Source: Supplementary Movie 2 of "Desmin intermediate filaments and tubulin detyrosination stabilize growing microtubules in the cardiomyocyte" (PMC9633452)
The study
The authors use isolated adult rat ventricular cardiomyocytes to test how desmin intermediate filaments and tubulin tyrosination affect the growth and shrinkage of microtubules.

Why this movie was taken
It is part of the basic description of microtubule behaviour in control cells, before desmin or tyrosination is altered. Cells were infected with an adenovirus carrying EB3-GFP and imaged live about 48 h later on an Airyscan confocal microscope. EB3-GFP marks the plus-ends of growing microtubules; it also gives a fainter, non-specific labelling of the Z-disk region, used as a sarcomere landmark. Inside these cells most microtubules run lengthwise, perpendicular to the transverse Z-disks. Single panel, one channel shown in blue. One frame per second for 4 min; printed clock in min:s, 00:00 to 03:59. Scale bar 2 µm.

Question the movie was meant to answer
How do individual microtubule ends behave over time in a control cardiomyocyte, and does their behaviour depend on position relative to the Z-disks?

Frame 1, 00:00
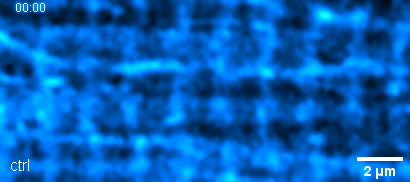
This is a small interior region of an adult ventricular cardiomyocyte, where microtubules run lengthwise through a contractile lattice of myofibrils and mitochondria. EB3 binds the newly added, GTP-like tubulin at a growing plus-end and is lost when growth stops. A moving EB3-GFP comet therefore reports polymerisation, and its disappearance reports a pause or catastrophe (the switch to shrinkage). The weaker Z-disk labelling supplies a ruler: transverse bands recur about every 2.0 µm, a plausible sarcomere length for a resting rat myocyte. Desmin surrounds and links myofibrils at the Z-disks, so the movie can test whether microtubule ends pause, shrink or resume growth preferentially there.

At the start, the myofibrils are in register and several longitudinal tracks carry strong EB3-GFP. The clearest is a streak of about 3 µm that spans more than one sarcomere and reaches two neighbouring Z-disks; a fainter, beaded track continues along nearly the same line. The streak is long for a single comet, so it probably includes EB3 along the microtubule lattice, as happens when EB3 is overexpressed, or several overlapping ends. Bright spots on Z-disks could be plus-ends or merely the non-specific label. One frame cannot show which ends are growing or in which direction.

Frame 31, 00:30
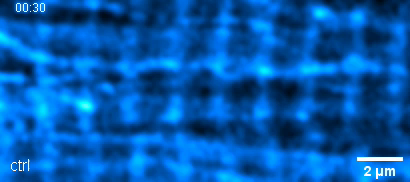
Three microtubules grow along the cell's long axis in the same direction, and all change behaviour at a Z-disk. The first EB3 comet, already present at 00:00, advances about 0.9 µm in 18 s (roughly 3 µm/min), dims as it reaches the next Z-disk, and is lost by 00:20. Its plus-end has therefore stopped polymerising. The faint track behind it also fades by 00:30, consistent with catastrophe and shrinkage, though focus drift could contribute.

A second comet is visible by 00:10 on a neighbouring, slightly oblique path. It covers about 1 µm at roughly 4 µm/min, reaches the Z-disk around 00:25, and then slows while remaining bright. Retained EB3 suggests that its cap persists, so this end is probably slowing or pausing.

The long streak loses most of its extra EB3 within 10 s and leaves a dim track, probably lattice label. From it a weaker third end emerges: after lingering mid-sarcomere it moves about 0.7 µm between about 00:16 and 00:26, then sits as a compact spot at the next Z-disk to 00:30. Most other Z-disk spots stay put, favouring background label or paused ends. Three arrivals are suggestive, but cannot establish a Z-disk preference.

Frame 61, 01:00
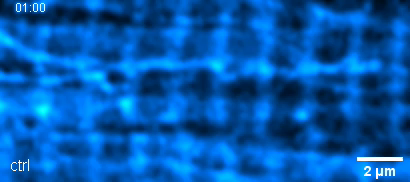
The paused microtubule resumes growth and crosses one sarcomere to pause again at the next Z-disk. Its EB3 comet leaves the first Z-disk by 00:35, covers about 1.5 µm by 00:45 (roughly 6 µm/min), then arrives and hardly advances from 00:50 to 01:00. This supports the earlier reading of a pause with its cap intact.

The comet is elongated while moving and compact once stalled, as expected if the EB3-binding zone shortens when tubulin addition slows. It looks brightest on arrival, partly perhaps because it overlaps the Z-disk label, then dims by 01:00 without disappearing. The cap may be eroding, but catastrophe is not yet visible. Stopping at successive Z-disks suggests a local obstacle or anchor, possibly desmin, which is not labelled here.

On a neighbouring track, EB3 appears just past the first Z-disk at 00:55 and extends slightly by 01:00, probably a new or rescued growing end.

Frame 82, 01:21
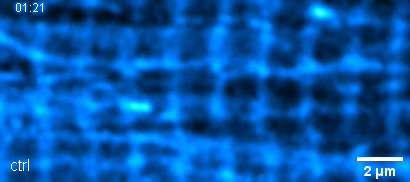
The microtubule paused at the second Z-disk regains a strong EB3 cap and grows again, so its dimming at 01:00 did not lead to catastrophe. Its tip stays put from about 00:48 until 01:06, a pause of just under 20 s. EB3 then brightens from about 01:05 and the tip begins to creep within a few seconds, too close together to say which came first. The leading edge moves about 0.9 µm into the next sarcomere by 01:21 (near 4 µm/min). EB3 still reaches back to the Z-disk, giving an elongated zone of newly added tubulin, perhaps overlapping Z-disk label. Cap and elongation therefore recover together, as expected when tubulin addition resumes after a local obstacle or anchor yields.

At another, distant Z-disk, EB3 builds up from about 01:04 at a dim track and lengthens slightly with little net advance, suggesting rescue or slow growth restarting there.

In contrast, the end seen just past the first Z-disk at 01:00 loses most of its EB3 by 01:07: growth probably stopped inside the sarcomere, although leaving focus is possible. Z-disks therefore look like favoured pause-and-restart sites, but growth can probably end elsewhere.

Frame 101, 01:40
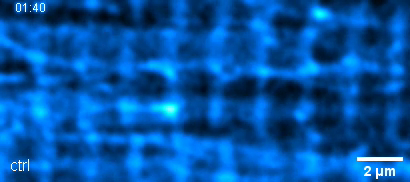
Two microtubules on neighbouring tracks grow across the same sarcomere almost in parallel, and both slow at its far Z-disk. The restarted end hardly moves until about 01:24, then advances about 0.8 µm by 01:37 (near 4 µm/min) and nearly stalls on reaching its third Z-disk. EB3 peaks there, probably from a dense cap plus some Z-disk label. By 01:27 the comet has separated from a fixed spot on the Z-disk it left, so much of the long EB3 zone at 01:21 was probably Z-disk or lagging EB3, rather than one continuous cap.

The second comet emerges about 0.4 µm past the previous Z-disk around 01:20, covers about 1.3 µm (5–6 µm/min) and reaches the far Z-disk around 01:34. It then stops and curves along the Z-disk while keeping its EB3 to 01:40, as if the growing end were deflected by an obstacle with its cap still in place; catastrophe is not evident.

The distant bright end barely moves, consistent with a long pause. Repeated arrivals strengthen the Z-disk preference, though the anchor remains unseen.

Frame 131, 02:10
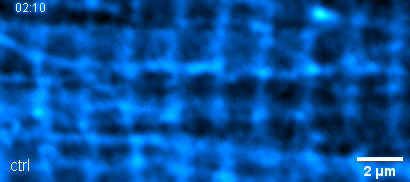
Two microtubules that stopped at the same Z-disk now meet opposite fates. On the curved track, the end pauses for just under 20 s, then crosses into the next sarcomere. Its EB3 fades and pulls back slightly around 01:50 and returns by 01:55, perhaps a brief loss and rescue of the cap, though a focus flicker could look the same. A compact comet clears the Z-disk by 02:00 and lengthens as it runs at roughly 3.5 µm/min, coming within about 0.4 µm of the next Z-disk by 02:10. The bend at 01:40 was therefore probably a detour around an obstacle.

The restarted end that had reached its third Z-disk loses most of its EB3 without moving on, and the track behind it fades too. This fits cap loss and probable catastrophe at the Z-disk, although shrinkage of the largely unlabelled lattice cannot be followed directly.

The distant end holds its EB3 at a fixed rear edge, and its front lengthens only slightly around 02:04–02:10, so any growth there remains very short. A Z-disk stop can therefore end in renewed growth or in cap loss.

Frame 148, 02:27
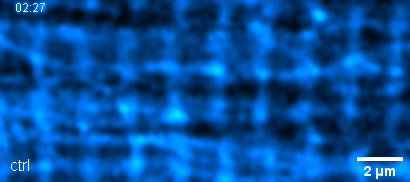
The end that crossed from the curved track completes its approach and pauses at the next Z-disk with its cap retained. Its tip slows over the last few tenths of a micrometre and arrives by about 02:16–02:20 while the rear of its EB3 comet catches up, so a zone of about 1.3 µm compacts to under 1 µm and stays bright to 02:27. The older tubulin behind the tip has probably hydrolysed its GTP while little new tubulin is added. This repeats the earlier pause and points again to an obstacle or anchor near the Z-disk.

The Z-disk where the restarted end had lost its EB3 regains a strong spot from about 02:17, peaking around 02:21–02:24, about 0.3 µm to the side of the earlier comet and creeping perhaps 0.2 µm onward. This is probably rescue and renewed growth on the same track after some 30 s without a clear cap, though a neighbouring microtubule moving into focus could look similar.

The distant end loses most of its EB3 abruptly between 02:13 and 02:16, including its short forward tail, then regains a smaller spot at nearly the same place by 02:27. That fits a failing cap followed by partial rescue, although brief defocus is possible.

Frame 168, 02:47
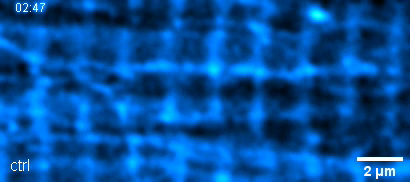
A microtubule held at a Z-disk restarts and grows across the next sarcomere, repeating the pause-and-run pattern. Its bright EB3 cap stays put until about 02:30, then elongates, with the leading edge moving roughly 0.6 µm by 02:37 (about 5 µm/min). By 02:40 the comet has separated from EB3 left at the Z-disk, probably background label or lagging cap. It then slows and dims, though weaker EB3 reaches the next Z-disk by 02:47. The cap probably thins as tubulin addition slows, but overlap with that Z-disk's label hides whether the end has paused.

On the neighbouring track, the EB3 rebuilt at the third Z-disk fades there, and a weak comet enters the next sarcomere, advancing about 0.5 µm between 02:38 and 02:47 (near 3 µm/min). The Z-disk where growth had failed is therefore probably also where it restarted, with a thinner cap than before.

The distant paused end rebuilds its EB3 from about 02:34 and is bright and slightly elongated by 02:47 with almost no advance. This strengthens the rescue reading, since a brief defocus would not explain such gradual recovery.

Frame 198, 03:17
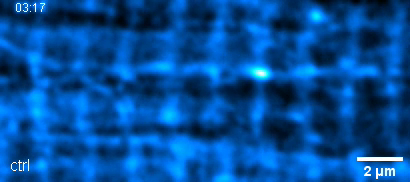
A microtubule end stops at a Z-disk and loses most of its cap, and growth then reappears about 0.5 µm short of that Z-disk and passes through it. The end that was still crossing the sarcomere at 02:47 reaches the Z-disk level by about 02:52 and dims through 03:02 without moving on. Around 03:04 a compact EB3 spot forms behind it and moves forward at once, covering about 0.6 µm by 03:17 (near 3 µm/min, slower than most earlier runs) as it crosses the Z-disk level and becomes the strongest cap so far. Either the stalled end shortened slightly and was rescued, or a second plus-end appeared on the same bundle. Its slow but unbroken passage shows that a Z-disk need not stop growth, although drag from a local obstacle would explain the low speed.

On the neighbouring track, the weak comet reaches its own next Z-disk by about 02:57 and fades there, another stop at that position.

The distant end shrinks to a smaller, dimmer spot with no advance: its cap is thinning, but its pause continues.

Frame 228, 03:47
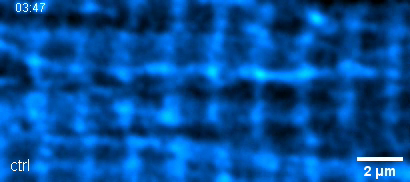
The microtubule that has just passed one Z-disk speeds up, grows across a whole sarcomere and stops at the next. Its EB3 comet lengthens by 03:22, and the leading edge advances about 1 µm by 03:27 (roughly 6 µm/min, about twice its speed through the Z-disk). That fits release from a local hindrance. The end reaches the next Z-disk level around 03:37 and makes no clear advance through 03:47.

This stop differs from earlier ones: EB3 does not compact strongly at the tip but fades into a continuous, gently bowed band joining both Z-disks. The cap is probably thinning over lattice-bound EB3, although overlapping ends in a bundle are possible. A separate EB3 spot persists at the Z-disk it left, either fixed label or a second end. The bow suggests that the microtubule is constrained near both Z-disks, but no anchor is visible.

On the neighbouring track, EB3 returns briefly just short of the Z-disk where the weak comet had faded, from about 03:17 to 03:28, perhaps another short rescue. The distant end keeps a fluctuating cap with no net advance.

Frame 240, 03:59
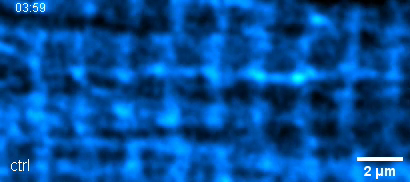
Growth on the bundle resumes again just short of a Z-disk. The even band of 03:47 gives way from about 03:53 to a compact EB3 spot roughly 0.5 µm before the Z-disk, which strengthens through 03:59 and edges forward by only about 0.15 µm. This resembles the spot that formed around 03:04, also about 0.5 µm short of its Z-disk. Weaker EB3 still lies beyond the new spot, at the Z-disk itself. The stopped end may have shortened slightly and been rescued, or a second end may have caught up along the bundle; a cap rebuilt in place at the stalled tip fits less well.

EB3 also condenses at another Z-disk on a track behind it after 03:55, too briefly to separate renewed growth from focus. The distant end keeps its cap and its long pause.

Across the movie, growing ends repeatedly pause, lose caps or restart near Z-disks and run between them, supporting a strong positional preference. Desmin remains a plausible but unseen anchor, untested in this control cell.

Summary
In this control cardiomyocyte, microtubules lengthen in short runs along the cell axis, and growth is repeatedly interrupted near Z-disks. EB3-GFP binds newly added tubulin, so it reports growing, capped plus-ends; shrinking microtubules are largely invisible. All clear runs point the same way, so these few microtubules probably share one polarity.

One end slowed at a Z-disk around 00:25, crossed a sarcomere by 00:45, and paused again for just under 20 s. It resumed growth from about 01:06 and reached a third Z-disk by 01:37, where it lost most of its EB3 by 02:10. EB3 rebuilt at that Z-disk from about 02:17, and a weaker comet crossed the next sarcomere by about 02:57, probably the same track rescued.

On a neighbouring track, an end stopped near the same Z-disk level around 01:34, then crossed to the next Z-disk by about 02:18. Growth there continued stepwise: a restart at 02:30, a stop from about 02:52, a new comet from 03:04 that passed that Z-disk slowly and reached the next by 03:37, and another compact cap from 03:53. Overlapping ends cannot be excluded. Clear runs proceeded at roughly 3–6 µm/min. A distant end at a Z-disk kept a fluctuating cap with almost no advance.

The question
The movie answers partly. Individual ends alternate between runs and pauses, and a pause can end in renewed growth or in cap loss; probable rescue can follow at the same Z-disk. Position appears to matter: ends slow or stop near Z-disks around 00:25, 00:48–01:06, 01:37, 01:34–01:52, 02:18–02:30, 02:52 and 03:37, and visibly restart there around 01:06, 02:30 and 02:40. On the followed runs, tips averaged about 3 µm/min within 0.35 µm of a Z-disk and about 4.5 µm/min elsewhere. The dependence is not absolute: EB3 disappeared inside a sarcomere around 01:07, and one end passed a Z-disk at 03:10–03:17 without stopping.

The evidence comes from a few tracks in one cell, Z-disk label can mimic a paused cap, and shrinkage is not directly visible. The movie therefore supports a positional preference without establishing its size, and does not identify desmin as the cause.

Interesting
EB3 twice reappears about 0.5 µm short of the Z-disk where the previous comet had stopped, at 03:04 and 03:53. The stalled end may shrink briefly and be rescued near the Z-disk. Confidence is moderate for the position and low for the mechanism, because a second arriving end would look similar. Labelling tubulin and EB3 together, with faster volumetric imaging, would separate these.

The distant end sits at a Z-disk and hardly advances, yet its EB3 is weak from about 00:35 to 01:04, strong by 01:15, abruptly lost around 02:15 and then rebuilt. Small rounds of growth and loss might maintain its cap, or an anchor might hold EB3 there. Confidence is moderate for the stalled position and low for the mechanism. Photobleaching the spot would test EB3 exchange, while tubulin labelling would show whether the tip changes length.

An end appears to bend along a Z-disk near 01:40 while keeping its EB3, and later continues into the next sarcomere. It may be steering around a structure or following another microtubule. Confidence is low, as overlap or focus could contribute. Three-dimensional imaging with labelled desmin and microtubules, followed by desmin depletion, would test whether desmin obstructs or guides it.

